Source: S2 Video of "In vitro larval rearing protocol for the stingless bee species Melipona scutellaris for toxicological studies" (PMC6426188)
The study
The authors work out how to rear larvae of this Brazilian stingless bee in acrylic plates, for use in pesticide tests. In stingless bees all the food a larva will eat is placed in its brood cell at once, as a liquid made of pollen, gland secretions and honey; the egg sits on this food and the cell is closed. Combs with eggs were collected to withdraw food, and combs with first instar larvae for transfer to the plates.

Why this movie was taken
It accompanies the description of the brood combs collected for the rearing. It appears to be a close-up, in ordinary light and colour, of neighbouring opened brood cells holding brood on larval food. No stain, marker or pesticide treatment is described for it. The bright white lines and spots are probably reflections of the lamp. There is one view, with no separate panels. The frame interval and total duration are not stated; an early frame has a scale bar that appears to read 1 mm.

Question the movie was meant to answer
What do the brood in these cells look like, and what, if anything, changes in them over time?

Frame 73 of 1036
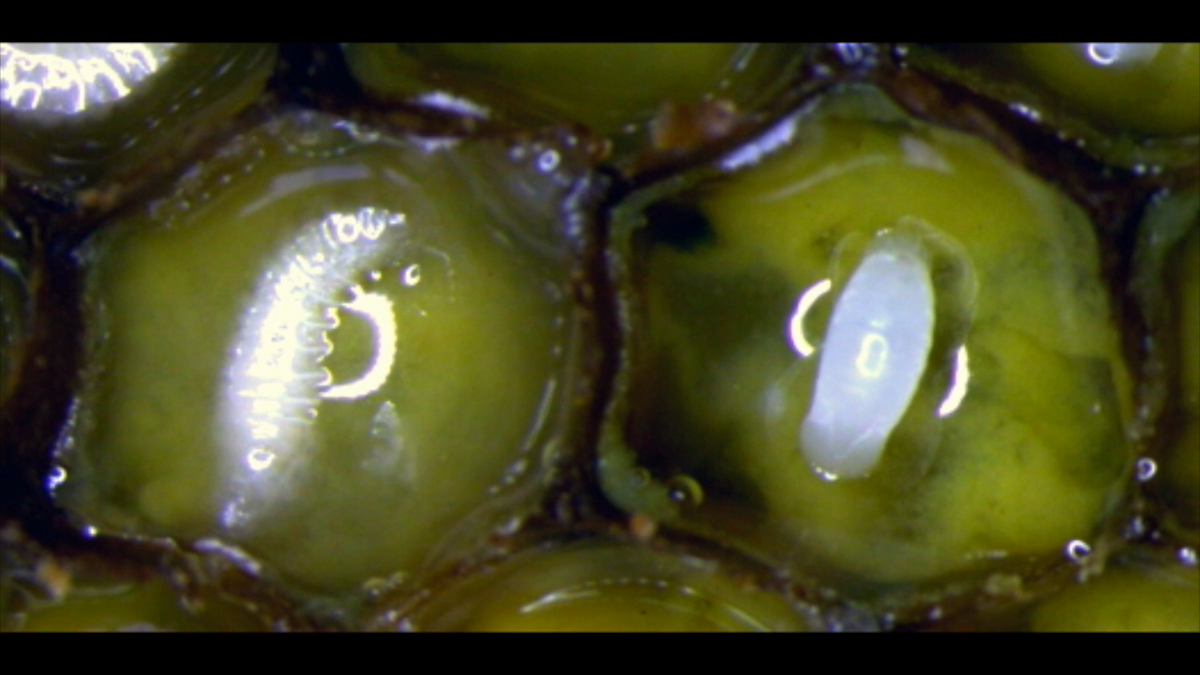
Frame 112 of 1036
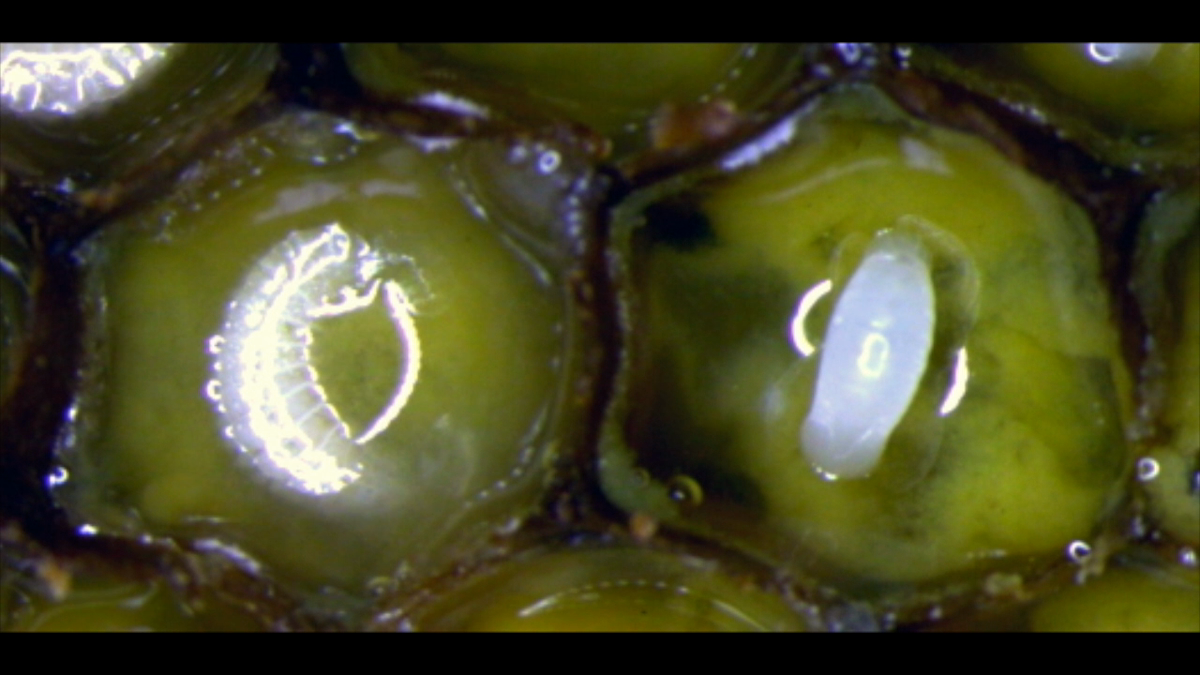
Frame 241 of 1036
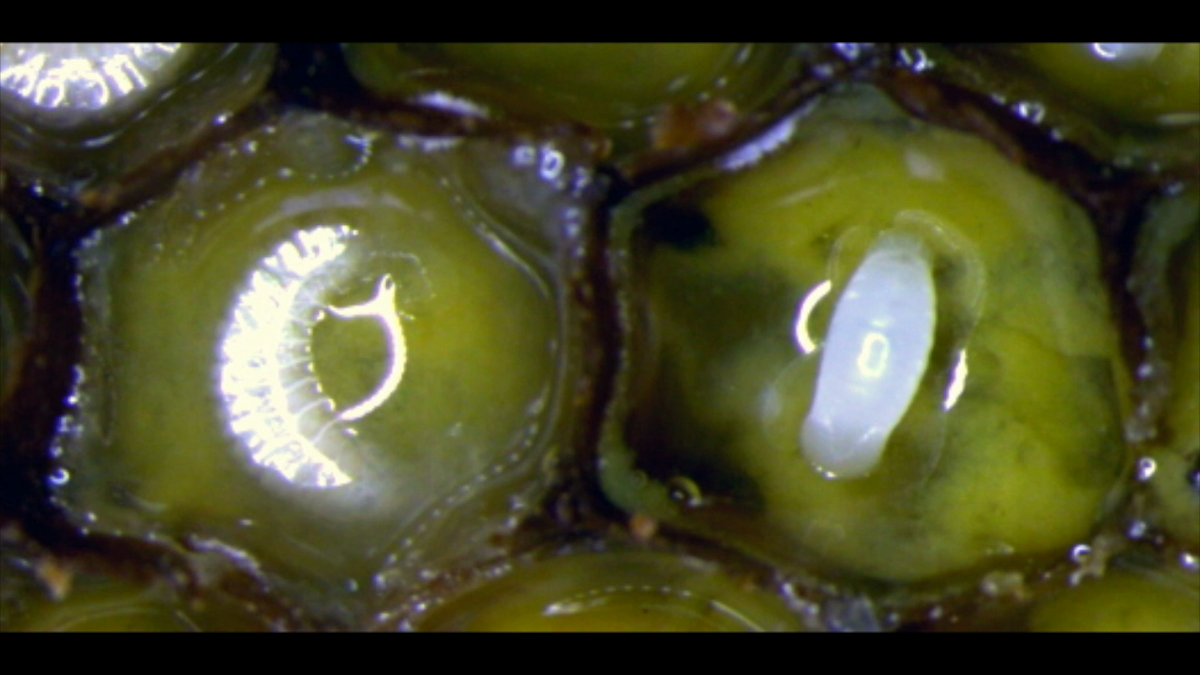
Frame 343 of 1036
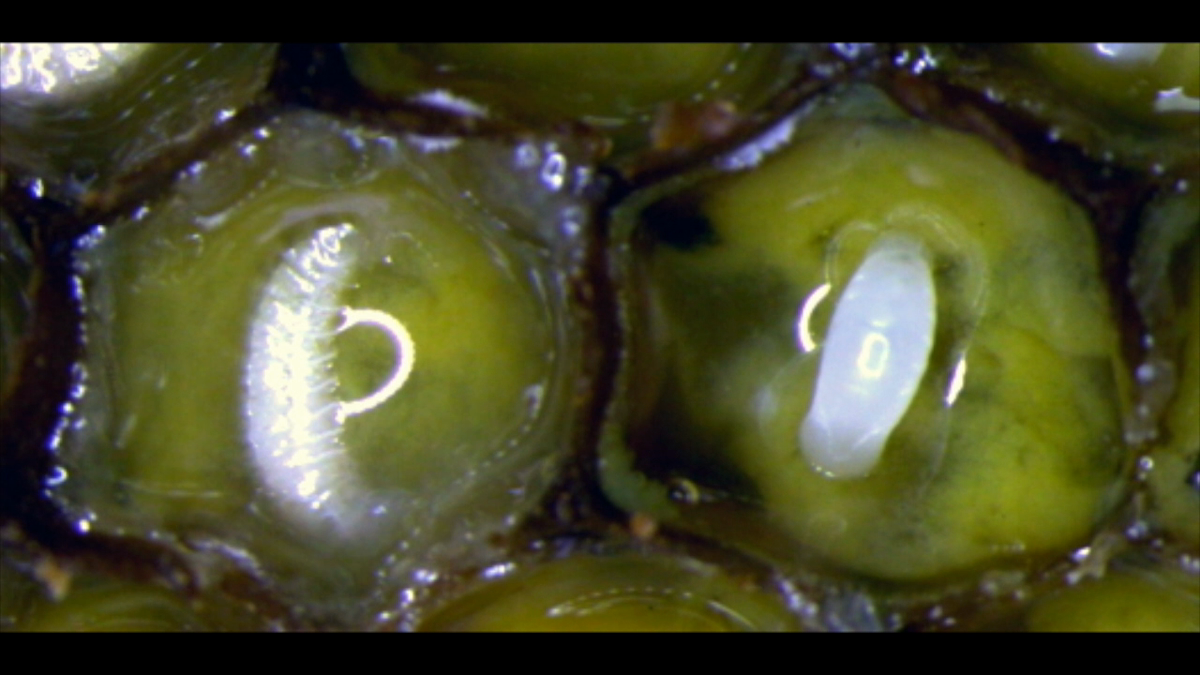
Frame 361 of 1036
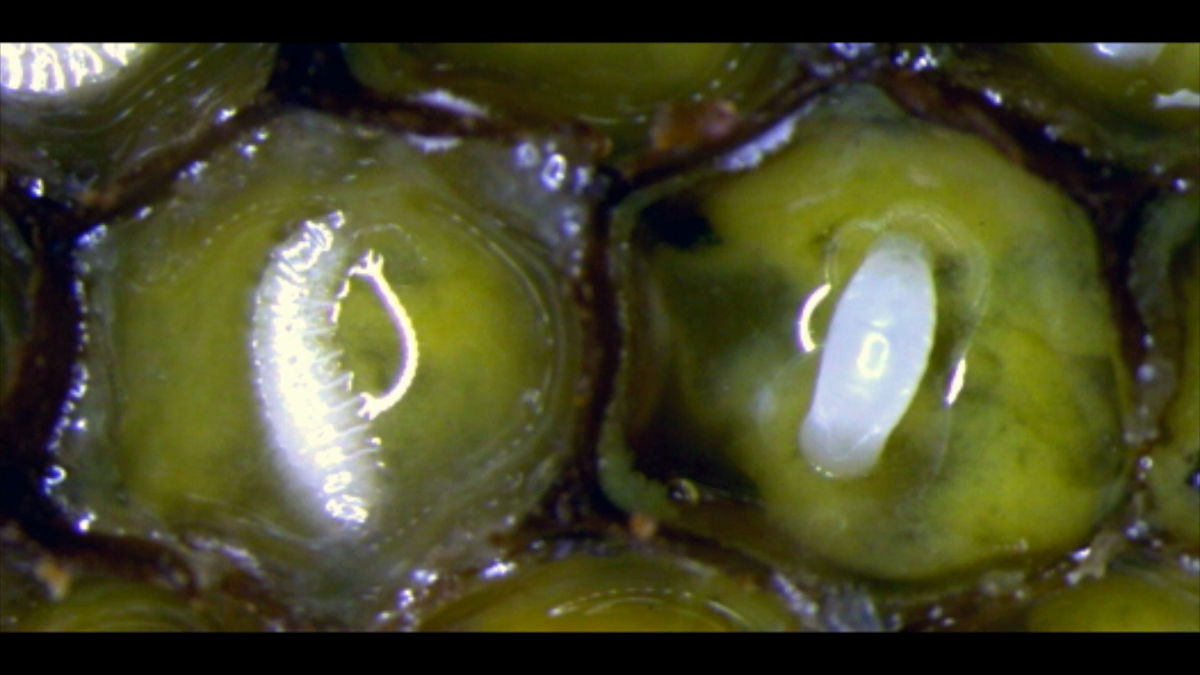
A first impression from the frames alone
Each early open-and-recurl bout seems to leave the older larva turned further the same way, like a ratchet. Frames: the notes treat the bouts as reversed, but the resting C does not return to the same orientation. Rough readings from the close-ups put the chord about 20 degrees one way before bout 1 (frames 30-59), near vertical after it (148-324), about 10 degrees the other way after bout 2 (412-589), and about 20 degrees after bout 3 (647-706). It changes little within rests. The fourth bout (821-850) adds little or nothing (883-1030 stays at about 15-20 degrees). Established: honeybee larvae turn on their food while feeding. Inference: the bouts may be steps of a slow circling that brings the mouth to fresh food, which gives the stretching a function the notes leave open. Rolling or submerged tips could mimic part of the turn.

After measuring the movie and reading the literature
Bee larva turns in two steps, then stops
In one filmed stingless bee larva lying on liquid food, two of four stretch-and-recurl bouts left its curled body turned further the same way, by about 25 and 15 degrees, while the third mostly undid a slow drift back and the fourth left no turn, so steady circling is not shown.

The older larva in the left cell lies as a C on liquid food. Four times it opens out and curls again. The claim is that each early bout leaves it turned further the same way, like a ratchet bringing its mouth to fresh food.

The tests needed for that function cannot be run or came out against it. The head end cannot be told securely, no feeding is seen, there is no clock, and there is only one larva. Turning also does not continue.

What is seen is a clear new same-way turn in 2 of 4 bouts. I outlined the larva in about 105 distinct images at four thresholds. Its long axis leans about 23-31 degrees right before bout 1, 0 to -5 after it, about -15 after bout 2 and about -19 after bouts 3 and 4. The first two steps, 27-32 and 14-18 degrees, far exceed the windows tested inside rests, at most about 4 degrees, though those windows overlap.

Bout 3 mostly restores what was lost. During rest 2 the larva drifts back from about -17 to -11 degrees, then returns to about -18.5. Matching silhouettes from frame 429 to 659 gives 2 degrees net, and bout 4 gives none.

Bout 1 has weaknesses too. Before it the larva is not still: its lean wanders over 22-32 degrees at one threshold. The top visible tip moves 40-45 degrees, the bottom one only 13-16, and the curl opens. Uncurling, roll or a sinking tip must be part of it. Bout 2 is nearer a true turn, as both tips move together.

Camera motion is an unlikely cause. The partition stays within 1.5 pixels and the egg next door turns slowly the other way. Other patches did not register cleanly.

My best reading, about 0.5, is a young larva settling on its food. Undirected re-posing is close behind, since two turns share a sense half the time. I also asked whether it had just hatched. A pale scrap and edge glare suggest so, but it is some 15-25% longer than its neighbour after hatching, so this stays open.

The paper captions the film "Ecloding egg" and reports no larval turning; Fig 7 shows only stills. The other movie has no larvae. The nearest paper opened says honeybee larvae move mostly after feeding, so repositioning is ordinary. What is left is one angle record from one larva. Time-stamped films of many larvae would decide it.

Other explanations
1. Undirected re-posing. For: only two clear turns; two undirected turns share a sense half the time; rest 2 drifts the other way. Against: nothing decisive. About 0.2.
2. Change in which part of each tip is submerged, uncurling, or body roll, as the main cause. For: in bout 1 the tips move unequally and the span shrinks about 30 deg; measured body area also falls through the film (29,394 to 25,165 px at threshold 120). Against: in bout 2 both tips move the same way and overlap reaches 0.91 after a 14-16 deg turn. Likely much of bout 1; as the main cause of both steps about 0.15.
3. Directed feeding circle or ratchet. For: first two turns share a sense and come in bouts. Against: bout 3 adds about 2 deg net, bout 4 none, rest 2 drifts back; the head end is not identified and no feeding is seen. About 0.12.
4. Camera or comb rotation, or shared food flow. Against: the partition is still and the neighbouring egg turns slowly the other way, 18.4 to 20.1 deg by frame 599, with no matching jumps. Below 0.03.

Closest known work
Nearest: PMC7968718 (opened). Honeybee larvae in the cell move mostly after being fed, read by its authors as reaching for fresh food; cocooning begins a transition from "transversal to longitudinal turns". Same: bee larvae reposition in the cell. Differs: progressively fed honeybee, no stepwise angles, no liquid mass provision.
PMC5570067 (opened): hatching in bees; its table lists rotation around hatching for many non-social bees, and it calls for study of stingless bees. Differs: hatching, not later turning on food.
PMC7251098 (opened): frequent larval movement during feeding in honeybee cells; no angles in the passages read.
PMC5773678 (opened): stingless bee larvae in vitro; my movement and turning words gave no match.
Left as new: only the angle record of one Melipona larva. Ten searches, of titles and abstracts only, gave no measurement of larval turning in stingless bees.

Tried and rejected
Low thresholds let the glare ring join the body and scatter the early angles, so four thresholds, larger opening and skeleton circle fits were compared. Contrast enhancement did not settle which end is the head. Comparing body length with the new hatchling did not support just-hatched. Regular bout timing (gaps of about 26, 27 and 22 images) proves little without a clock. Following single body segments across a bout was not done: glare hides them and one segment spacing is about the size of a step.

